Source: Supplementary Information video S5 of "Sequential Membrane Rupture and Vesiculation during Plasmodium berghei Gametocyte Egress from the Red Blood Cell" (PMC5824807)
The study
The authors film gametocytes, the sexual stage of this rodent malaria parasite, as they leave the host red blood cell after activation. The parasite is enclosed by two membranes: the parasitophorous vacuole membrane and, outside it, the red blood cell membrane. An activated male gametocyte can make up to eight motile flagellar gametes (exflagellation); the cell body left behind is called the residual gametocyte.

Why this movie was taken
It is one of the representative high-speed recordings of live egress, four per sex; this one is Male 1. Blood from infected mice was diluted 1:100 in activation medium with xanthurenic acid and filmed by differential interference contrast with a 100x objective. No mutant or inhibitor is mentioned for this movie; the exact strain is not stated. There is no fluorescent marker, so grey levels are optical contrast only. Single panel, no labels. Recording generally began about 2 min after activation; no clock or scale bar is visible in the frames seen, and the frame interval is not known.

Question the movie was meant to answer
What happens to the host cell, the surrounding membranes and the parasite as a male gametocyte leaves its red blood cell, and when?

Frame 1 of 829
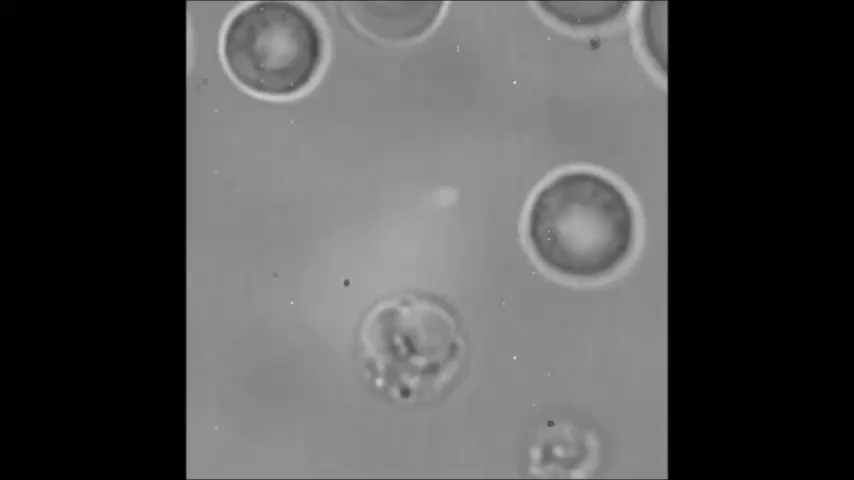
A male *Plasmodium berghei* gametocyte, the rounded granular cell below centre, lies among red cells in activation medium and still looks enclosed in its host. Its plasma membrane should sit inside the parasitophorous vacuole membrane, with the red cell membrane outermost. Other work shows that xanthurenic acid and cooling raise cGMP, activating PKG and releasing calcium. The male then replicates its genome three times and assembles axonemes in its cytoplasm, while secretory vesicles discharge proteins that help open the two membranes, including a perforin-like protein that permeabilises the red cell. The movie tests when and how each barrier gives way relative to flagellar beating.

Here the parasite nearly fills its host: a faint smooth rim surrounds coarse granules, and the dark ones are probably haemozoin, the crystalline residue of digested haemoglobin. Neighbouring red cells have dense, uniform interiors and strong edges, as expected of haemoglobin-filled cytoplasm. The weak edge of the infected cell suggests that little haemoglobin remains around the parasite, either because it was eaten or because the host membrane already leaks; one frame cannot separate these. The curved contour inside the rim may be the parasite or vacuole boundary. No free flagellum is visible. A second granular cell, cut off by the field edge, may be another parasite.

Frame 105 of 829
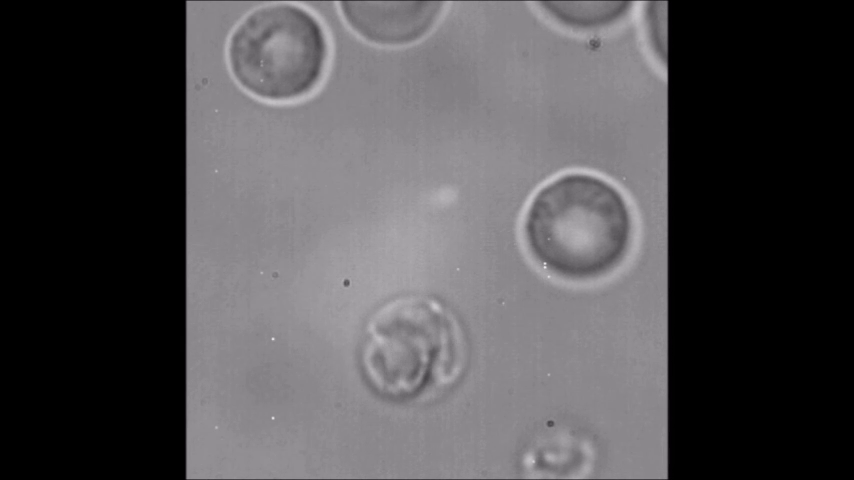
The male's interior is now being reorganised inside a host that still holds it. The smooth domed parasite contour shifts toward the opposite side of the host, the dark granules are carried from the periphery into a band across the middle, and the arrangement keeps changing. Neighbouring red cells drift only slightly, so flow is an unlikely cause. The likeliest driver is newly assembled axonemes starting to beat, with dynein sliding microtubules and twisting the cell body, though rotation of the whole cell or a focus shift could contribute.

By the end, long curved bands lie between the parasite body and the rim, following the host's curvature. These may be axonemes bent against the confining membrane, or folds of the parasite or vacuole membrane; without a label I cannot tell. The outer rim stays round and about the same size, and no flagellum projects beyond it, so the red cell membrane still confines the parasite mechanically, even if it is already leaky. Whether the vacuole membrane has opened remains unresolved.

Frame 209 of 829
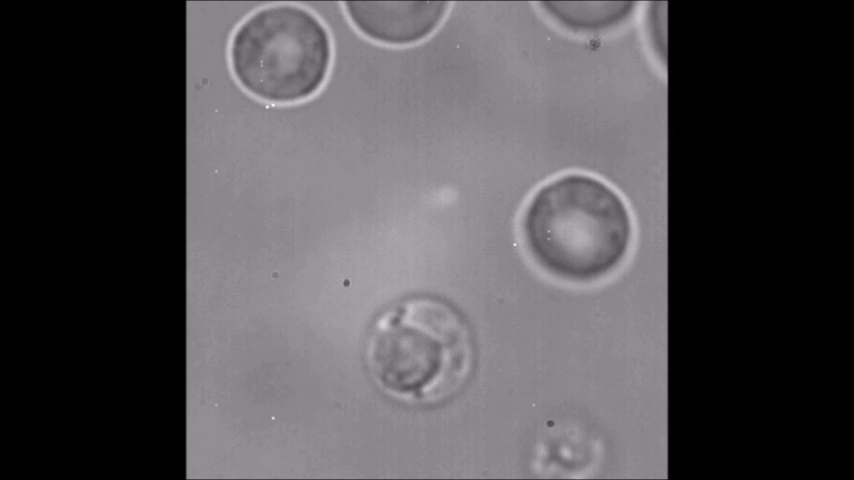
The male now separates into a compact round body and a looser peripheral crescent, all still inside the host. Early in the interval its contents are jumbled and the dark granules sweep through the cell. The rounded body then becomes distinct and stays against one side of the host, while strands and granules keep shifting in the crescent. This sustained internal motion strengthens the case for axonemes bending under confinement. The body may be the future residual gametocyte and the strands flagella coiled around it, but vacuole membrane folds or vesicles could look similar.

By the end, part of the crescent forms a smooth, granule-free pocket between the body and the host rim, bounded by a bright line on the body side and by granules at its ends. It could be leftover host cytoplasm, vacuole space or a lobe of parasite cytoplasm. The whole crescent is far paler than neighbouring haemoglobin-filled red cells, so little haemoglobin remains there if it is host cytoplasm; leakage or earlier digestion could explain that. The outer rim stays round and nearly constant in size, and nothing projects through it. The red cell membrane has therefore not visibly torn open, and vacuole rupture remains unproven.

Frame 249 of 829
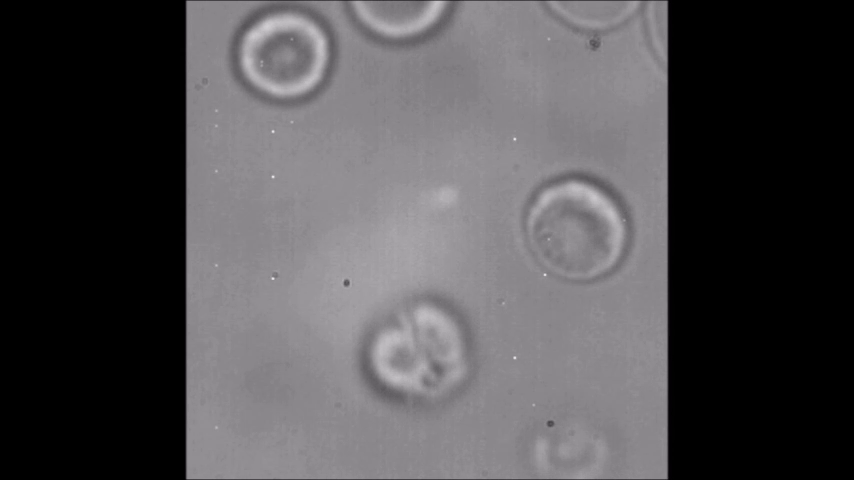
The male keeps churning inside its host, and the churning is concentrated in the space beside the compact body. That body stays against one side while strands and dark granules, probably haemozoin, are repeatedly rearranged next to it. Because neighbouring red cells hold still, the force must come from within the infected cell, most likely from axonemes beating against the membranes around them. Midway, the smooth pocket between body and rim gains a distinct rounded boundary and presses against the body, while the granules and strands are pushed to its ends. The pocket therefore behaves as a compartment of its own rather than a passing loop of flagella. It could be enclosed host cytoplasm, a lobe of parasite cytoplasm or space bounded by vacuole membrane.

By the end the male appears as two lobes, the body and this pocket, with a cleft between them and granules gathered at one end of it. Every red cell changes contrast at that moment, so the focal plane has moved; the sharper cleft and heart-shaped outline may be a different optical section rather than sudden division or host collapse. Until then the host rim stayed round, and no flagellum is seen outside even now, so red cell membrane rupture is still not shown.

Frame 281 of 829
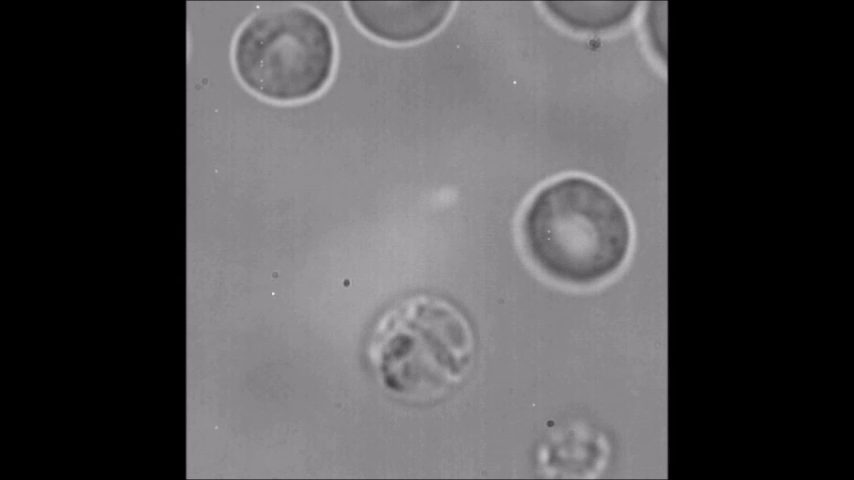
The male is still churning inside an intact-looking host, and its body and granules are being turned around within it. While the focal plane holds steady, the dark granules at one end of the cleft shift and drop from view. As focus then moves, the body briefly appears as an oval capped by strands, and soon afterwards a long diagonal band divides the contents, with granules clustered at the opposite side of the host. Axonemes beating under confinement remain the likeliest driver, and the band could be bundled flagella or the edge of the body, though the focus change accounts for some of the difference.

The heart shape noted earlier was an optical section: the refocused host is round, with a thin continuous rim and no flagellum outside. Next to the parasite, the host space is nearly as pale as the medium while neighbouring red cells are dark, which fits haemoglobin loss, but when it happened is unclear. The red cell membrane still holds the parasite; the vacuole membrane's state cannot be resolved.

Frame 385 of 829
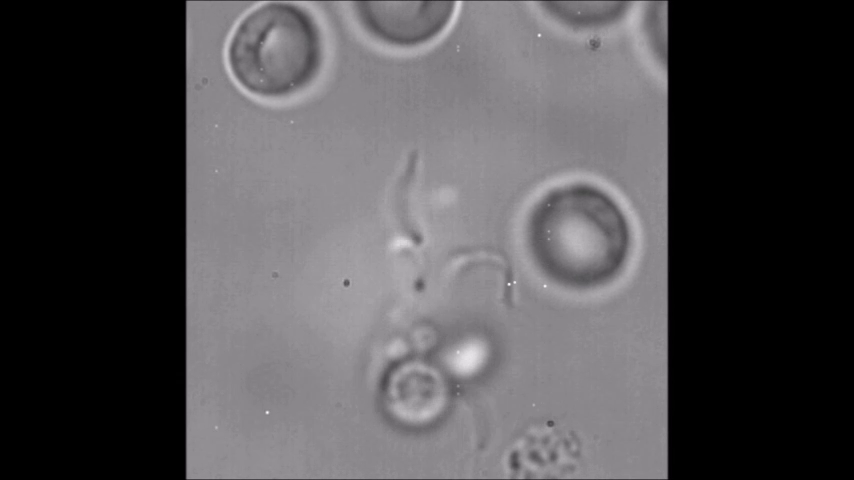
The male breaks out of its host and exflagellates, starting through a local opening. Its host first fits closely around two compartments, the granular body and the smooth pocket beside it, with small round profiles in the notch between them. The outline then turns angular and knobbly between about frames 293 and 315, probably as axonemes push on a weakening membrane. At about frame 319 the first flagellum projects beside the notch while the outline still wraps the rest, so both membranes must now be open there. In other work the vacuole membrane goes first (PMC8853644), and the male-specific perforin PPLP2 is needed to rupture the red cell membrane (PMC7349110); this movie does not resolve that order.

From about frame 341 the body rounds up and draws apart from the smooth pocket, which becomes a separate refractile lobe by frame 375. A second flagellum emerges on the body's opposite side. Another strand follows the lobe's edge, then springs clear as an arch toward the neighbouring red cell, with its base still running to the complex. These changing curves support dynein-driven axonemes as the source of the earlier churning.

The compact granular body is probably the residual gametocyte. The large lobe and smaller rounded ones beside it could be resealed host membrane, vacuole membrane or parasite cytoplasm.

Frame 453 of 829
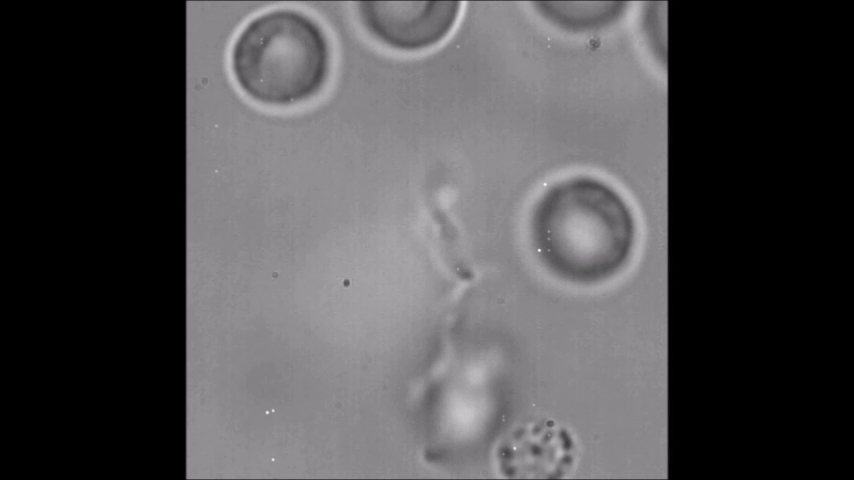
The male is in vigorous exflagellation, with several flagella beating while still linked to the cell body. They change from extended waves to crossed strands and tight curves, as expected when dynein bends axonemes now freed from the host. A blurred strand runs from this tangle back to the body, and another short process shows on the body's far side, so gametes have not clearly separated. The flagellum reaching the neighbouring red cell joins the tangle early in the interval, so it too is probably still tethered.

The body blurs early while red cells keep their contrast, and shifts more than they do; the flagella are probably dragging and tilting it out of plane. Of the lobes beside it, the largest broadens and dims step by step over the same frames before it is lost from view. That gradual fading fits a lobe carried out of focus with the tilting complex better than bursting, though its fate and membrane origin stay unknown.

The second granular cell's granules rearrange and sharpen within a rounder outline; it may be another activated gametocyte, though rotation or focus could explain this.

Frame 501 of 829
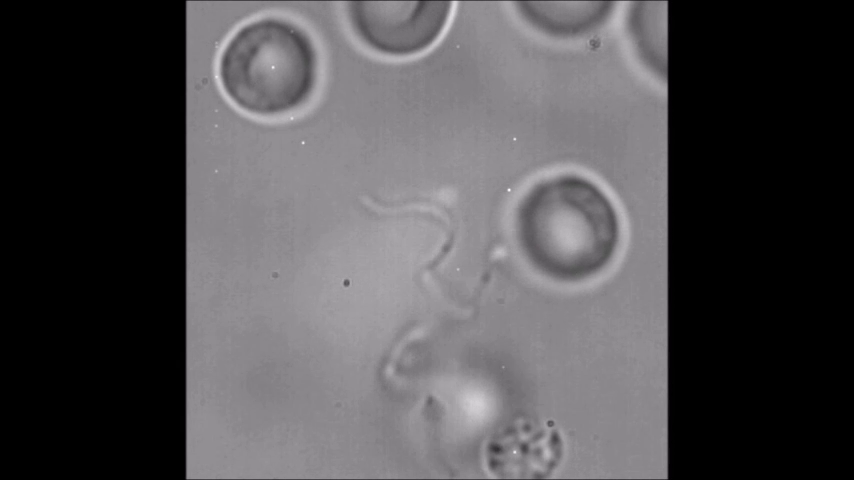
The male is still exflagellating, and its flagella now separate into individual beating axonemes, at least three in view. Two diverge from a shared stalk on one side of the body: one repeatedly reverses its curvature, while the other sweeps to the edge of the neighbouring red cell, pulls back and extends again. A third strand sweeps along the body's far side, strengthening the earlier hint of a process there. Each bends differently, as expected if each axoneme has its own dynein-driven wave. The stalk buckles into a loop near the body, so I see no clear gamete release.

Red cells drift together late on, but the blurred body does not follow, so it shifts relative to them; unequal flagellar pull is probable. The small lobe capping the body fades, leaving a beaded strand whose origin, membrane or cytoplasm, is unresolved. Dark thickenings along the flagella could be nuclei entering gametes, but bends through focus would look alike. The second granular cell stays round, with no flagella.

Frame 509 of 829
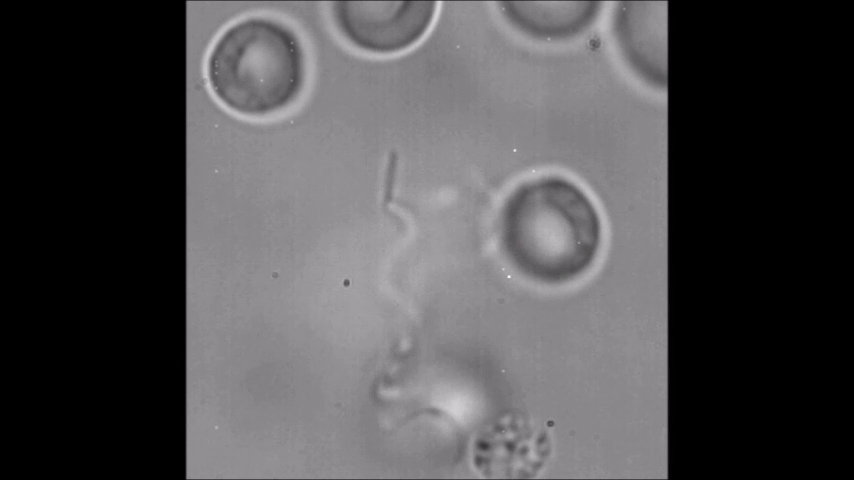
The male is still exflagellating, with each flagellum changing shape on its own schedule, which fits axonemes that generate their own dynein-driven bends. The longest first swings its free end away from the body in an S-shaped wave. It then holds a short, straight distal segment above a sharp kink while the shaft nearer the body stays curved. The flagellum that reached the neighbouring red cell pulls back out of view, and a faint strand later lies along that cell's edge, probably the same flagellum out of focus. The third strand goes from trailing away from the body to curving round it, then arching across it.

The stalk crumples into tight zigzags beside the body, so the flagella look tethered and I see no gamete release. The straight tip darkens as its orientation changes, so the dark thickenings noted earlier are weaker evidence for nuclei. This time the body drifts roughly with the red cells and the second granular cell, so flow, not flagellar pull, explains most of its displacement.

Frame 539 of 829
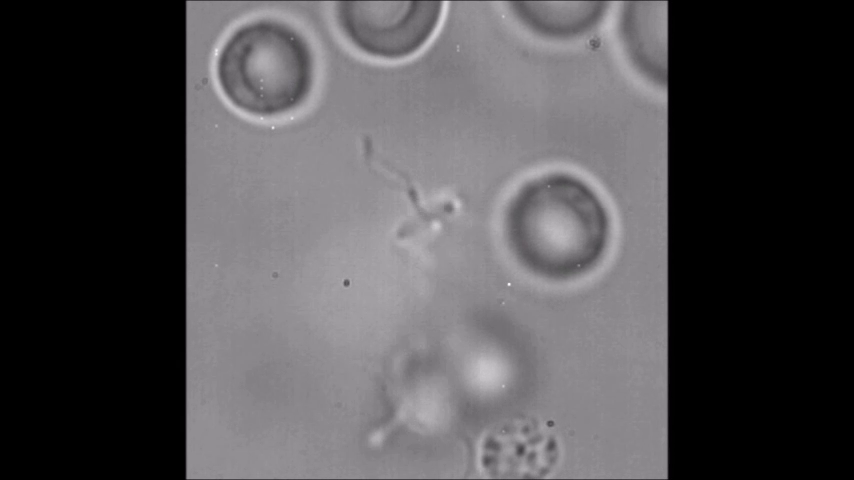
The male is still exflagellating, and its out-of-focus cell complex again shows two parts, now moving apart. The compact body, probably the residual gametocyte, shifts toward the beating flagella, mostly early in the interval and far more than the red cells drift, so flagellar pull or tilting is more likely than flow. It uncovers a paler mass that first looks like a faint round lobe and then becomes irregular. This may be the large lobe seen just after egress, coming back toward focus, with flagella crossing it; parasite cytoplasm is also possible. One strand curves from this mass toward the second granular cell, and another ends in a short knobbed process.

The long flagellum's zigzag base straightens into a continuous link with the complex, so the crumpling was reversible slack in a tether. The flagellum then kinks again and ends in tight bends beside its partner, which has again reached and left the neighbouring red cell. The link fades as they beat. That may be the first sign of gamete detachment, but loss of focus would look the same.

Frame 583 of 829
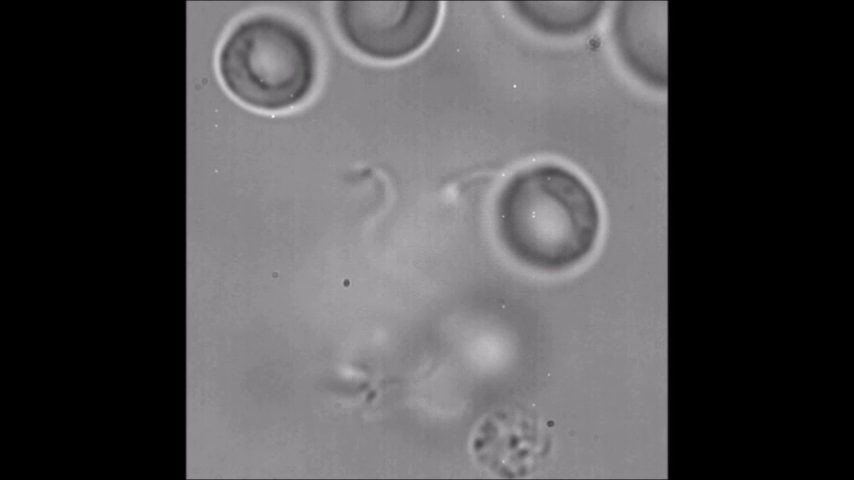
The male is exflagellating on two sides at once, with at least four flagella now distinguishable. The irregular mass beside the compact body resolves into strands that cross, close into a loop, coil, then extend as a curved process from near the body. These rapid shape changes fit beating axonemes, so much of what I called membrane or cytoplasm was probably flagella, including the knobbed process; the pale material that remains could still be either. Another strand repeatedly bends toward the second granular cell, then fades.

On the opposite side, the long flagellum and its partner run as separate waves back almost to the body. Later they meet in a loop, and by the end only their outer parts are sharp. This weakens the previous hint of detachment, since the link comes and goes with focus; no gamete visibly swims free. The partner again bends to the neighbouring red cell without visibly entering or deforming it. The body moves somewhat more than the drifting red cells late on, probably through flagellar pull.

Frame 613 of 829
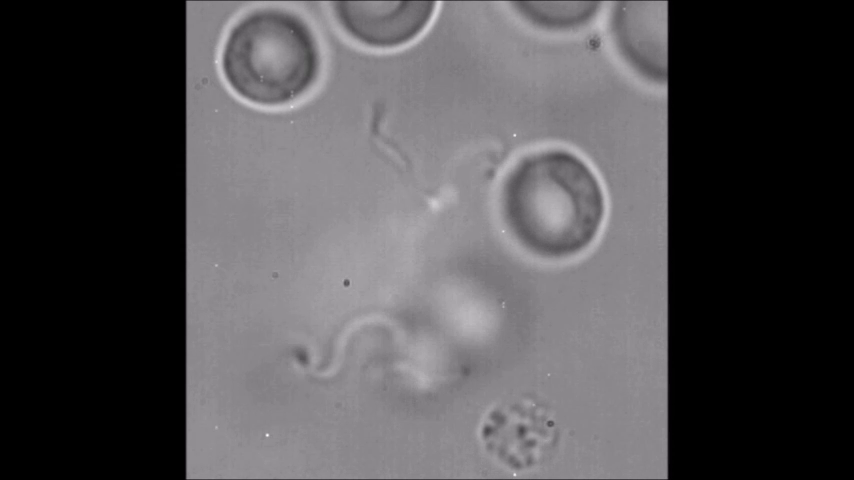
The male is still exflagellating, and its flagella now appear to drag the whole cell complex along. The compact body and the pale mass shift together toward the beating strands, opposite in part to the drift of the red cells and about twice as far, so flow alone cannot explain it. Their shared movement suggests that the two parts remain connected.

Beside the pale mass, one flagellum goes from an arch to a tight coil, then quickly opens into a full S-wave running back almost to the mass. That rapid recovery fits bends generated along the axoneme by dynein. On the other side, the long flagellum passes through kinks and zigzags, and midway its shaft can be followed toward the body, so it is probably still tethered; no gamete visibly swims free.

The partner flagellum repeatedly reaches the neighbouring red cell and ends hooked at its edge. The cell keeps the slightly oval outline it had before this contact, so no pushing or indentation is shown; the flagellum merely overlaps its bright optical rim. Exflagellating *P. berghei* males are known to bind red cells and gather them into clusters (PMC6175877), but adhesion and chance overlap cannot be separated here.

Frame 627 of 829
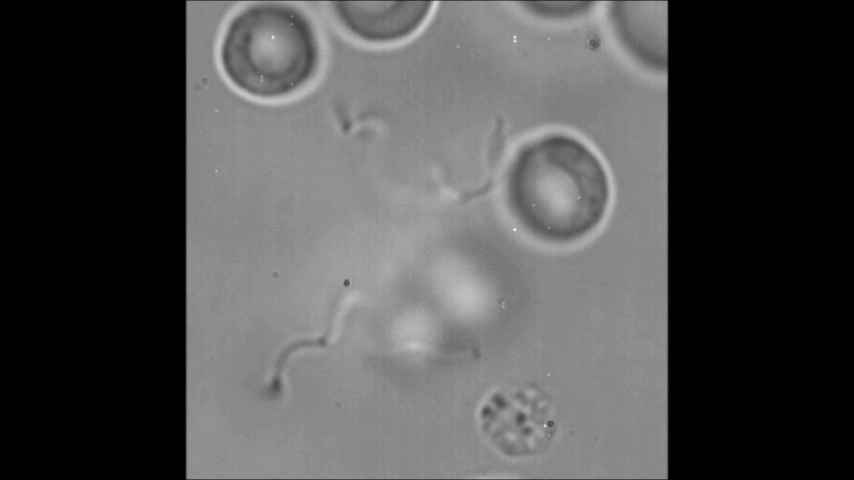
The male is still exflagellating, with the long flagellum and its partner beating independently beyond a shared base. Through repeated changes of shape the two keep meeting at a fork, from which a faint strand runs back toward the body. Both are therefore probably still tethered, perhaps because they left through the same opening or share a sleeve of cytoplasm at the base.

The partner straightens until its tip meets the neighbouring red cell, folds back, then lies along that cell's edge. The red cell's outline does not measurably change, so neither pushing nor entry is shown; adhesion remains possible.

On the opposite side, the flagellum beside the pale mass coils, kinks sharply and reopens into a wave. Its inner end now fades short of the mass, through either focus loss or detachment. Another strand appears beneath the mass. Body and mass move in the drift direction but about one and a half times as far as nearby cells, so flagellar pull probably adds to flow.

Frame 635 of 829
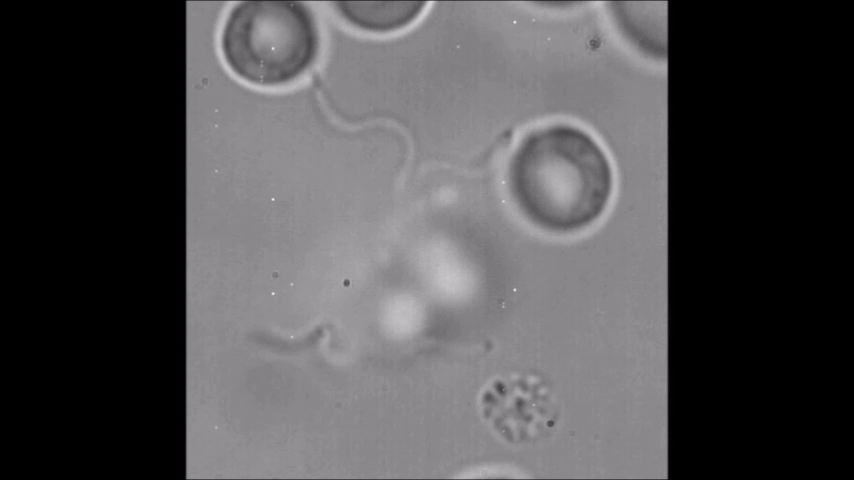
The male is still exflagellating, and its flagella on both sides look tethered. The flagellum beside the pale mass runs back almost to it midway, then curls into a hook. Focus loss therefore explains its previously faded inner end better than detachment. The long flagellum opens from a sharp kink into a smooth S-wave, as bends driven by axonemal dynein pass along it, and it again meets its partner at a fork whose faint stem leads toward the body. This supports a common base for the two.

The partner's outer part stays at the neighbouring red cell while its shaft folds and extends. Sustained contact favours adhesion somewhat, although the cell shows no clear deformation or entry. The long flagellum touches a second red cell, leaves, then reaches it again. Body and mass shift sideways together while nearby cells mainly follow the drift, so flagellar pull probably contributes.

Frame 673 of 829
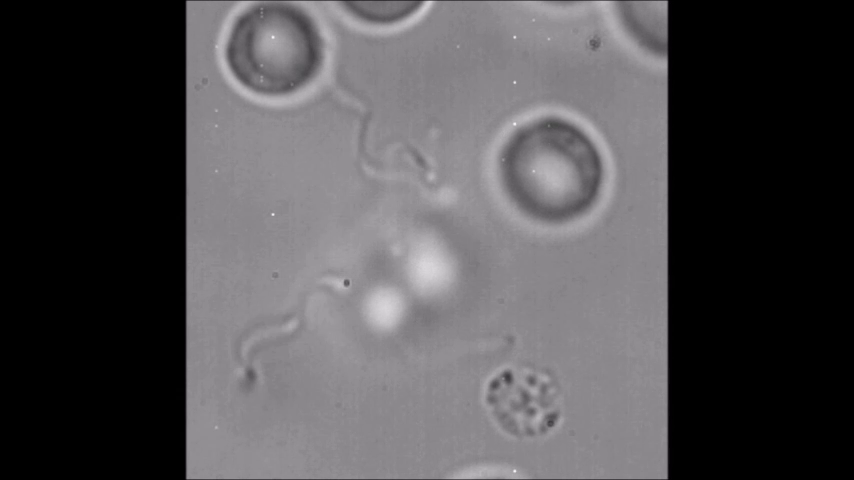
The male is still exflagellating, and one flagellum may now be pulling on a host red cell. The long flagellum passes through a kink, a smooth S-wave and a zigzag, and its far end repeatedly returns to the second red cell. Late on, that cell moves toward the male by roughly an eighth of its diameter, while the other cells share only a little of the sideways part of this shift. Adhesion with traction is plausible, though local flow could do the same.

The partner reaches past the first red cell, then withdraws and stays folded into a V, with no lasting attachment. Its fold lies close to the base of the long flagellum, consistent with the fork they share.

The opposite flagellum cycles through full waves and hooks, at times reaching the cell complex, so it is probably tethered. The strand below the pale mass changes shape less and extends toward the second granular cell; it may be a weakly beating flagellum. No gamete visibly swims free.

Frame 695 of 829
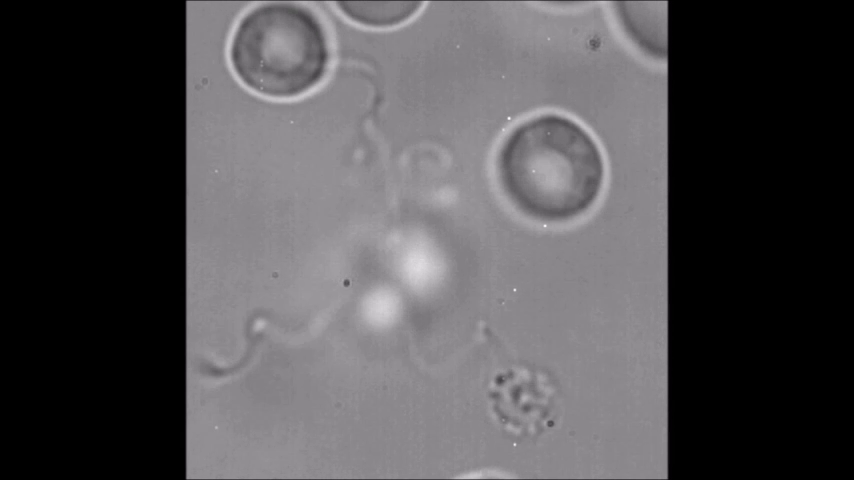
The male is still exflagellating, and its long flagellum keeps hold of, or keeps returning to, the second red cell. The outer end stays at that cell's edge while the shaft passes from kinks to an S-wave and back, so contact persists through dynein-driven beating. The contact point shifts along the edge, as a sliding tip would. Late on, the red cell moves slightly toward the male and the compact body has shifted toward it, while other cells move little or the opposite way. Adhesion with mutual traction is therefore somewhat likelier than drift, though the shift is small and the red cell shows no clear deformation.

The partner curls from a V into a slowly changing loop. By the end, it and the long flagellum join at a fork whose stem runs to the body, which again supports a common base. A small round profile appears between the body and the long flagellum and moves outward; it could be a vesicle or another flagellum's tip seen end-on.

The opposite flagellum keeps reaching the complex. The strand below bends into a deep curve reaching the second granular cell, supporting a weakly beating flagellum. No gamete visibly swims free.

